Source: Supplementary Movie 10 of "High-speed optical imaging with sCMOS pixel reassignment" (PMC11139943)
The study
The authors build sHAPR, in which a fibre bundle rearranges a small two-dimensional image (20 × 40 fibres) into a thin strip, so an sCMOS camera on an epifluorescence microscope can record at up to 25.6 kHz.

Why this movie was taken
It is one of three neuron examples. Cultured rat hippocampal neurons (21–28 days in vitro) are loaded with the calcium dye Fluo-4 (brighter when calcium rises) and stimulated with an electric field pulse. Three sequences follow one another: raw widefield fluorescence of a single stimulation at 100 Hz; a before/after contrast map, down-sampled into a mask that removes background; then sHAPR data, 25.6 kHz, from at least ten averaged stimulations, with each pixel's rise fitted to a sigmoid. The last part plays at 0.004× with a clock in ms. Its colour bar is normalized F/F0, from black (0) through red, green, blue, cyan, magenta and yellow to white (1). The coarse squares are pixels. Objective (40× or 100×) and scale for this movie are not stated here.

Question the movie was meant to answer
After stimulation, when does the calcium signal rise in each part of the cell, and is there any spatial order to it?

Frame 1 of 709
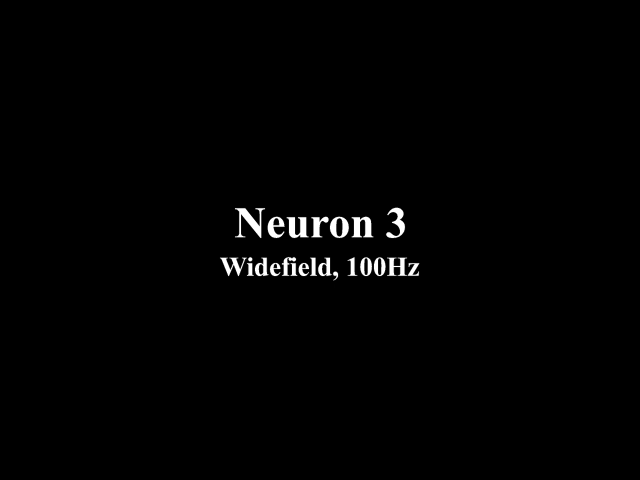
The system is a rat hippocampal neuron after three to four weeks in culture, old enough in such cultures to have branched dendrites, a long axon and working synapses. At rest, pumps and exchangers hold its cytosolic calcium near 50–100 nM, more than ten-thousand-fold below the millimolar level outside. A field pulse depolarizes the membrane and, if it reaches threshold, opens voltage-gated sodium channels and fires an action potential. The spike then opens voltage-gated calcium channels in soma, dendrites and axon, and calcium enters within about a millisecond, mostly during repolarization. Fluo-4 binds that calcium and brightens, so it reports the spike indirectly, delayed by channel gating, diffusion from the membrane and dye binding. Clearance by pumps, exchangers and buffers is far slower than entry.

The experiment asks whether all parts of the cell rise together or in sequence. Order could come from a spreading spike, but also from local channel density or surface-to-volume ratio: thin neurites should fill faster than a thick soma. The field itself also polarizes opposite ends of the cell differently.

The neuron's state cannot be judged yet, because this opening card shows no cell; it announces only the 100 Hz widefield recording, whose 10 ms sampling is probably too coarse to resolve the onset order.

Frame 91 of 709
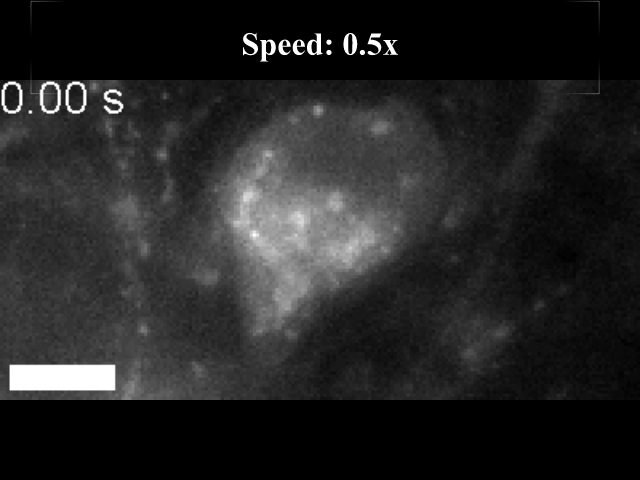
The neuron appears to be at rest: the clock reads 0.00 s, and this single image shows no calcium response yet. It presents a large, rounded soma tapering at one end into what is probably the base of a dendrite. A smoother, dimmer oval filling much of the broad end is probably the nucleus, pushing the organelle-rich cytoplasm toward the taper.

That cytoplasm is brightest and granular, but brightness here need not mean high calcium. Raw Fluo-4 signal also follows cell thickness and dye amount; the puncta are probably dye trapped in organelles, or autofluorescent lysosomes. Only a rise after the pulse will separate responding cytosol from this static signal.

Faint beaded processes beside the soma are probably neurites, perhaps other cells' axons with boutons. With so much of the view being soma, membrane-to-centre diffusion may shape any order. If the dim oval is nucleus, it should rise later, since calcium must reach it through the cytoplasm and nuclear pores.

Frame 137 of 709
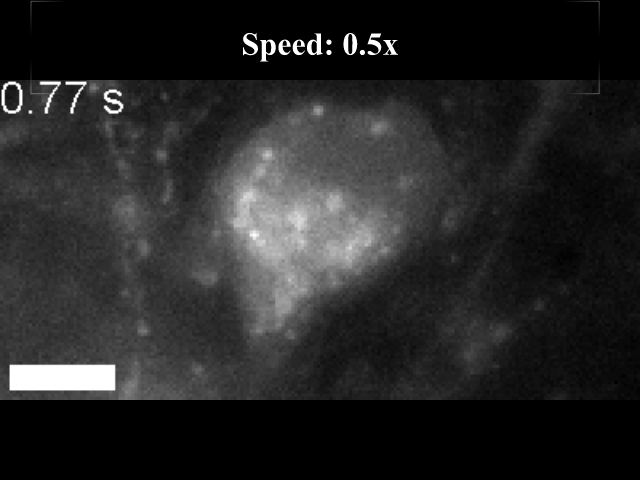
The neuron fires a calcium transient, most likely because a spike opened voltage-gated channels over its whole surface. Between 0.17 and 0.20 s the rim brightens by roughly 20%, the small bump at the broad end by about 30%, the dendrite base by 10-20% and the puncta-rich cytoplasm by only 6%, while the nearby neurites and background stay level. The gentler brightening before this and the flash at 0.33 s lift everything together, so they are lamp changes, not calcium.

Rim, bump and dendrite base lose about half of their gain over the next 0.1-0.2 s and keep 3-7% at 0.77 s; the fall of the raw image to its starting level there is partly lamp dimming. This fits fast entry followed by slower extrusion and uptake, with Fluo-4 itself prolonging the signal.

The presumed nucleus behaves differently: its centre gains 15% at once, creeps up to about 18-19% near 0.4 s, and still holds 15% at 0.77 s. Late filling and slow emptying suit a nucleus that exchanges calcium with cytoplasm by diffusion, although cytoplasm above and below probably supplies part of the early step. In cultured hippocampal neurons under train stimulation, nuclear calcium also rises after submembrane and central calcium (PMC9795003). No wave crosses the soma at this sampling.

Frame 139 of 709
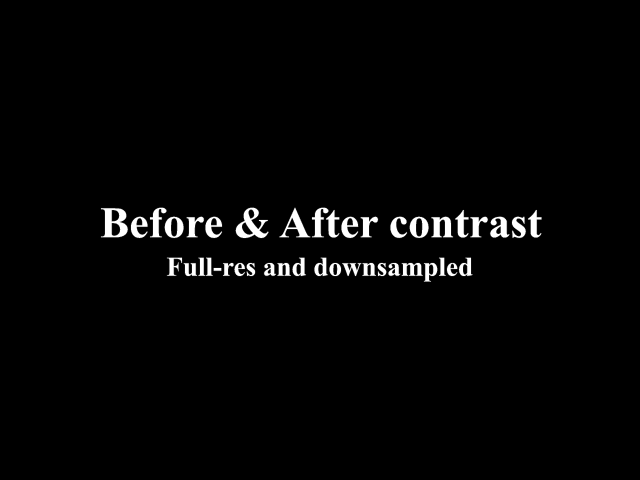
The neuron is out of view: a title card ends the single-stimulation recording, last seen at 0.77 s with rim and cytoplasm mostly recovered and the presumed nucleus still raised, so nothing new about its calcium can be read here.

The coming before/after comparison should show which parts of the cell gained calcium, whatever their resting brightness. If the puncta are trapped dye or lysosomes, they should largely cancel, leaving the cytosol; a lamp change would instead lift everything in proportion to its brightness. The beaded neurites should stay dark, since they did not brighten with the cell. The balance between rim and presumed nucleus will depend on when the "after" image was taken: an early one favours the rim, a late one the nucleus.

Such a map shows where calcium rose, not when. Down-sampling will also blend membrane with deeper cytoplasm, and probably nucleus with its surroundings, blurring any short diffusion delay between them.

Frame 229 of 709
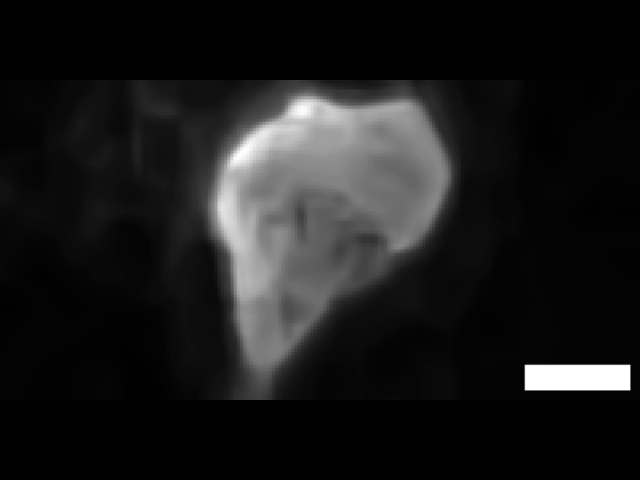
The neuron gained calcium throughout its soma and into the base of the tapering process, as expected if a spike opened calcium channels over most of its membrane. The organelle-rich cytoplasm, brightest at rest, now shows the weakest contrast, with dark spots probably where the puncta sat. Static dye or autofluorescence there would dilute the fractional rise, and a lamp change could not produce this reversal.

The strongest contrast follows the rim along one flank and a small bump at the broad end, possibly the root of another neurite. Calcium entering thin cytoplasm there meets little volume, though denser channels, field polarization or a slight cell shift could also favour one side. Such a rim-weighted pattern matches the first moments of the single-trial transient rather than its late, nucleus-weighted phase, so the "after" image was probably taken soon after the pulse.

The presumed nucleus already gains more than the puncta-rich cytoplasm, helped by overlying cytoplasm and low static signal. Neighbouring neurites barely register, as in the single trial, so they responded little or are too thin and dim to detect. The order of rise remains open.

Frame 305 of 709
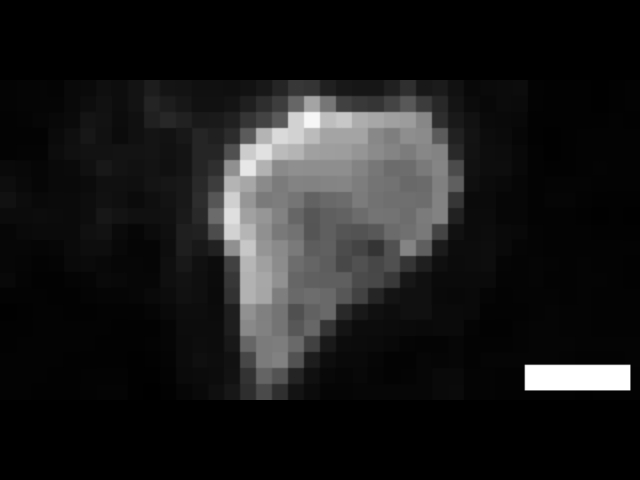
The neuron itself has not changed: this is the same calcium-gain map, averaged into coarse blocks, so it reveals no new physiology. The strong gain along one flank and at the bump survives averaging, so it spans an appreciable strip of peripheral cytoplasm rather than a few stray pixels. The puncta-rich cytoplasm stays weakest, its dark spots now merged into broader patches. The neighbouring neurites remain near background, so a mask based on this map will probably exclude them and confine the timing test to the soma and dendrite base.

With the soma about 14 blocks across, each block probably covers around a micrometre or more, mixing membrane-adjacent and deeper calcium. Buffered calcium typically needs milliseconds or longer to diffuse that far, so a rim-to-centre delay could still be detectable at 25.6 kHz. The weak-gain cytoplasm should give the noisiest onset times, and normalization will hide its smaller rise.

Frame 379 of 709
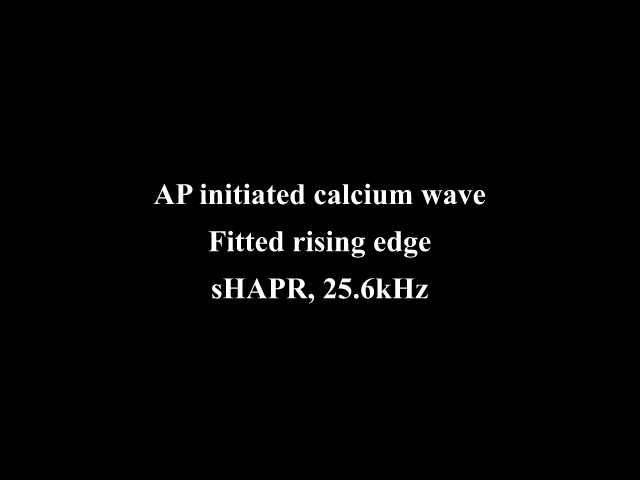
The neuron is out of view, so nothing new can be read about its calcium; this card introduces the fitted rising edge and calls it an action-potential-initiated calcium wave. That name is the authors' interpretation, since no travelling front has been visible so far.

Speed should help tell the mechanisms apart. In other neurons, a spike typically crosses a soma-sized distance in roughly a tenth of a millisecond or less, only a few samples at 25.6 kHz. Inward diffusion of buffered calcium from the membrane takes milliseconds or more, while a regenerative wave of release from the endoplasmic reticulum usually needs a hundred milliseconds or longer. Millisecond delays running from rim to centre would therefore favour diffusion; an end-to-end order would suggest uneven channel opening or field polarization.

The curves will be averaged and fitted, so their smoothness is not physiological, and trial-to-trial spike jitter could broaden the rise.

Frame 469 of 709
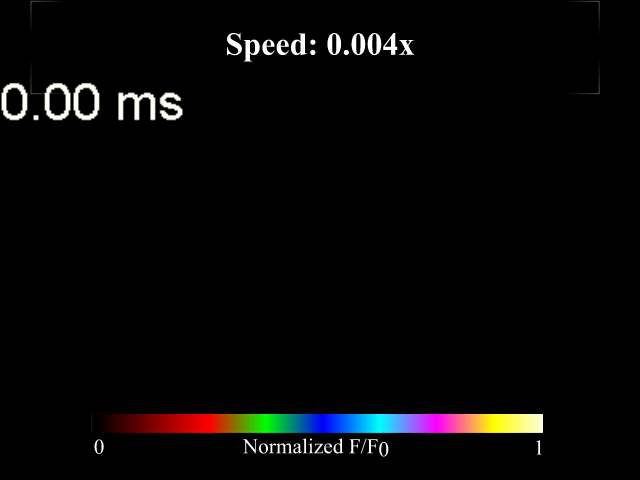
The neuron sits at its pre-rise baseline at 0.00 ms: no part of the soma or dendrite base has yet gained detectable calcium on the fitted scale. The whole field is at zero, but this does not mean the cell is empty of calcium. Normalization sets each pixel's resting level to zero, so the 50–100 nM typical of resting cytosol and the static puncta both disappear, and responding cytoplasm looks the same as masked background.

The uniform zero does show that no region starts visibly ahead of the others, so the order can be read from here. Whether 0.00 ms marks the field pulse or just the start of the fitted window is not stated, so delays between regions will be safer to interpret than the absolute latency from spike to calcium. Because each pixel is probably scaled to its own maximum, later differences should reflect timing and steepness of the rise, not how much calcium entered.

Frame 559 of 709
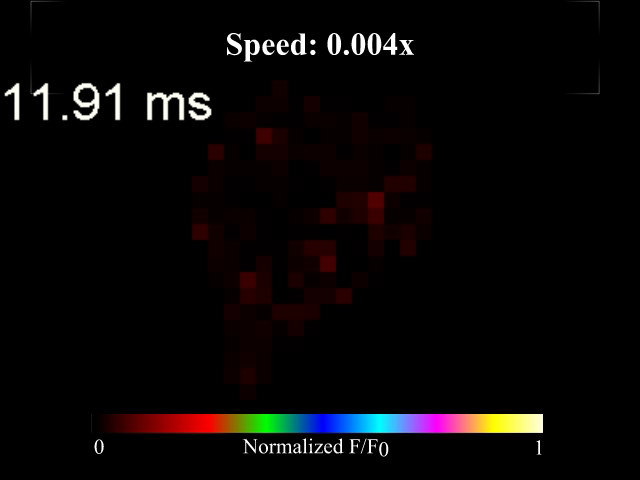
The neuron's calcium is starting to rise across the soma and dendrite base almost together, probably as channels opened by the spike let calcium in over most of the membrane. Nothing registers through 5.84 ms; a few separated blocks appear faintly by 7.4-7.9 ms. By 11.91 ms about 40% of the cell has passed 0.02 of maximum, most blocks are still below 0.03 and the strongest is just under 0.1.

No front links the leading blocks. Some lie at the rim, but the strongest are inside, in or beside the puncta-rich cytoplasm, and the dendrite base is not ahead. This gives no clear rim-to-centre order yet, although widefield also collects calcium entering through membrane above and below the interior. The presumed nucleus, at about 0.01, is as low as the rest of the interior, so no nuclear delay can be read.

Leading blocks need not have risen first: a shallow fitted sigmoid starts early yet reaches half-maximum late, and noisy, weak-gain cytoplasm is prone to that. Half-rise times will be the fairer test.

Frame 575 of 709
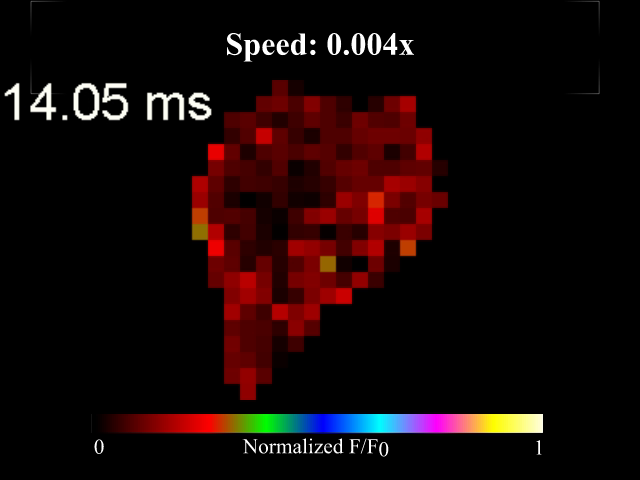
Calcium entry is now driving a steeper rise across the soma and dendrite base, and a rough spatial order is emerging. Most of the cell climbs from about 0.01-0.02 to roughly 0.06-0.13 by 14.05 ms, gaining fastest after about 13.3 ms. Channels probably opened over most of the membrane within a short window, though the gathering pace also follows from the fitted sigmoid's shape.

The rim is ahead on average (about 0.12 against 0.08 inside), with a few blocks on both flanks near 0.3, while a patch inside the soma stays near 0.04 or less. That slow patch lies in the puncta-rich cytoplasm, whereas the presumed nucleus, near 0.09, rises with the bulk of the cell. A rim-to-centre order is therefore appearing, as expected if thin peripheral cytoplasm fills quickly, but it is not complete: some interior blocks elsewhere in the puncta-rich cytoplasm rise as early as the rim, and the edge of the broad end does not lead.

The dendrite base rises with the bulk of the soma, so no end-to-end wave is evident. Half-rise is still ahead everywhere.

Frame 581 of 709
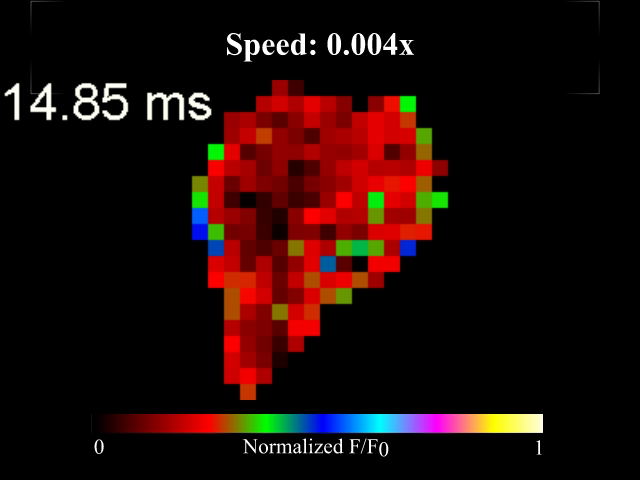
Calcium is now accumulating steeply, and the neuron's flanks are pulling ahead of its interior. In 0.8 ms most of the soma and dendrite base roughly doubles, to about 0.13-0.24 of maximum, while several rim blocks on one flank and one on the other reach about half. Some of these already led at 14.05 ms and are first to half-rise, so their lead is not just the early foot of a shallow fitted curve. The rest of the rim is mostly at 0.2-0.3, and the edge of the broad end, near 0.17, does not lead. The slow patch in the puncta-rich cytoplasm stays near 0.07, while the presumed nucleus, near 0.18, keeps up with the cell as a whole.

This strengthens an edge-to-core order, as expected if entering calcium fills thin peripheral cytoplasm first and thick cytoplasm more slowly. Depth is not enough: an inner group of blocks within the weakest-gain cytoplasm reaches 0.35-0.45, perhaps through entry across overlying membrane, local release or, where gain is so low, fitting noise. The dendrite base keeps pace with the bulk of the soma, so there is still no end-to-end wave.

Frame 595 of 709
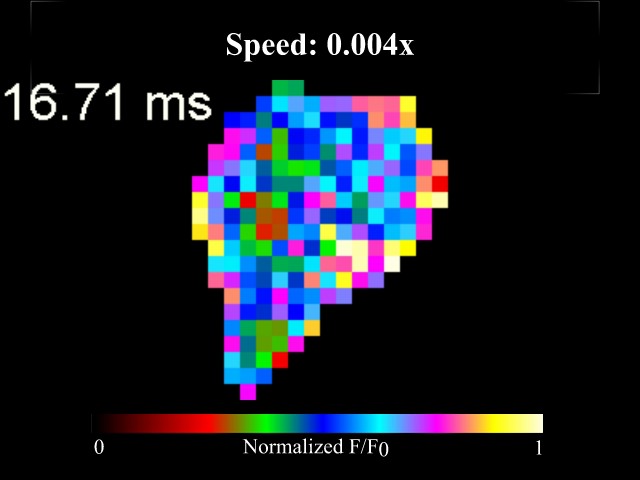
Most of the neuron now passes half-rise, and the order is edge before core. The rim typically crosses half at about 15.5-16.1 ms and stands near 0.65-0.85 at 16.71 ms, whereas the interior typically crosses about 0.8 ms later and sits at 0.45-0.65. The slowest patch, in the puncta-rich cytoplasm, has reached only about 0.3; the presumed nucleus, near 0.6, is not behind the rest of the interior, so no nuclear delay shows on this millisecond scale.

The dendrite base repeats the pattern: its edges are near 0.6-0.75, its core near 0.45. A repeated edge lead argues against an end-to-end wave and suggests that thin cytoplasm reaches its own maximum sooner than thick cytoplasm.

Buffered calcium would probably need longer than 1 ms to cross several micrometres sideways, so much of the interior is probably supplied through membrane above and below it. The slow patch may be where the cell is thickest or richest in organelles and buffers. Exceptions show that distance from the visible edge is not everything: a fast group inside the weakest-gain cytoplasm is almost at maximum, while the broad-end edge and its bump, where gain was strongest, reach only about half. Isolated outliers are probably fitting noise.

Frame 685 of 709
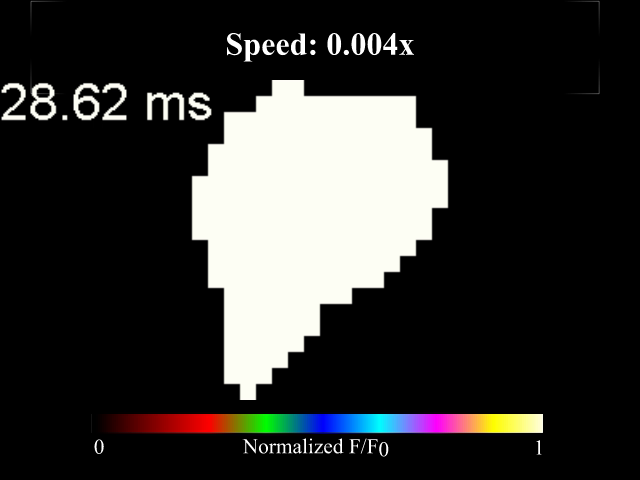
Calcium entry is finishing, and the core catches up with the edge. By 18.54 ms most of the rim and much of the interior are at about 0.85-1, while a strip of blocks down the puncta-rich side of the soma and the core of the dendrite base lags at 0.55-0.8. By 20.68 ms nearly all exceed 0.9, and the last stragglers, mostly interior, level off by about 26 ms.

The presumed nucleus is near 0.9 by 18.54 ms, level with the rest of the interior, so the slowest region is cytoplasm. Overlying cytoplasm probably supplies much of the nuclear signal here, and the slow creep to a peak near 0.4 s seen in the single trial falls outside this window. The lagging strip favours an edge-to-core order, probably set by cytoplasmic thickness, buffering and short-range diffusion, over an end-to-end wave.

The final uniformity means that each block reached its own fitted plateau, not equal calcium. A sigmoid cannot show the clearance seen earlier over hundreds of milliseconds.

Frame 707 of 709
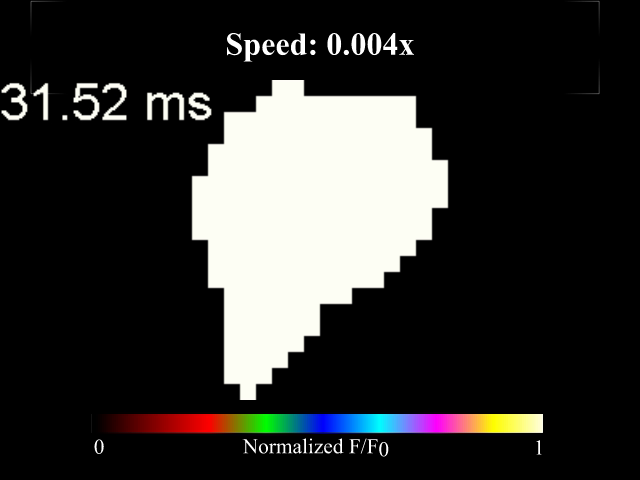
The neuron has not visibly changed: every block of the soma and dendrite base stays at its fitted plateau from 28.62 to 31.52 ms. Calcium entry driven by the spike is probably long over by now, and extrusion has barely begun, given that the single-trial recording took hundreds of milliseconds to decline. The plateau cannot confirm this, because a fitted sigmoid would hide a slow decline or a later release from internal stores.

So the movie's answer rests on the earlier rise. The edges of both soma and dendrite base generally led the core by about 0.5-1 ms at half-rise, with exceptions and no end-to-end front. That suggests near-synchronous channel opening, followed by faster filling of thin cytoplasm than thick. The "wave" is therefore better read as an edge-to-core delay, probably not regenerative release sweeping the cell.

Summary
The field pulse probably made this neuron fire, opening voltage-gated calcium channels over most of its soma and dendrite base; Fluo-4 reports the resulting calcium, not voltage itself. In the single trial, once lamp changes are discounted, the cell brightened abruptly between 0.17 and 0.20 s: rim by about 20%, presumed nucleus 15%, puncta-rich cytoplasm 6%, neighbouring neurites not at all. Rim and dendrite base then lost half their gain within 0.1-0.2 s, whereas the nucleus peaked near 0.4 s and still held 15% at 0.77 s. The contrast map showed gain throughout the soma, strongest along one flank and a small bump, and weakest in the puncta-rich cytoplasm.

In the averaged, fitted data, nothing registered through 5.84 ms. Scattered blocks appeared by 7.4-7.9 ms, and at 11.91 ms all were below 0.1. At 14.85 ms a few rim blocks reached half-maximum while most of the cell stood at 0.13-0.24. About three-quarters had passed half by 16.71 ms, and nearly all exceeded 0.9 by 20.68 ms. The uniform plateau to 31.52 ms reflects normalization and fitting, not equal or permanently raised calcium.

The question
The movie answers this partly. Calcium rose steeply across the soma and dendrite base at about 14-17 ms on the movie clock, with a real but imperfect spatial order: rim blocks typically reached half-rise at 15.7 ms and the core at 16.5 ms. Frames 575-595 show this best, and frames 606-626 show the core catching up. Both flanks led, but the broad-end edge and bump did not; the slowest parts were a patch of puncta-rich cytoplasm and the core of the dendrite base (about 17-17.3 ms). The presumed nucleus (16.4 ms) was not delayed on this scale. No front travelled from end to end, so near-synchronous entry with faster filling of thin cytoplasm fits better than a sweeping wave. Neuron 2 of the same study agrees, its thin dendrites leading the soma centre by about 1 ms; Neuron 1 shows no clear ordering by distance from the edge. Work on cultured hippocampal neurons under train stimulation also found dendrites first, then submembrane, central and nuclear regions (PMC9795003). The movie does not prove the mechanism: depth explains only part of the timing, dim edge pixels, averaging and fitting could distort it, the fitted outline sits about one block off the contrast map, the pulse time is not stated, and distant neurites and axon were not timed.

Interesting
1. An inner group of blocks in the puncta-rich cytoplasm rose as early as the rim, while a neighbouring patch of the same cytoplasm was the slowest in the soma. Overlying membrane, release from nearby endoplasmic reticulum, or local thickness and buffering could explain the contrast; but the fast group sits where gain is weakest, so poor fits are likely. Low confidence. Check repeatability and fit errors, image in optical section, and block ryanodine receptors.

2. The presumed nucleus had two phases: a fast step shared with the cytoplasm, then a slow creep to a peak near 0.4 s and prolonged retention while the rim recovered. Nuclear calcium can influence transcription, so retention would outlast the brief spike signal. Exchange by diffusion is likely; uncaging in hippocampal neurons found no envelope barrier, though with slow imaging (PMC1950097). The fast step may be overlying cytoplasm. Moderate confidence for retention, low for the fast step. Use a nuclear stain, a nucleus-targeted indicator and confocal line scans.

3. Calcium gain was strongest along one flank and at the bump, but gain did not predict timing: the two flanks reached half-rise within about 0.1 ms of each other, and the bump was late. Field polarization or uneven channel density could shape the amount of calcium without setting its order. The gain asymmetry is visible; its cause is uncertain. Reverse or rotate the electrodes, and compare with spikes evoked by current injection.

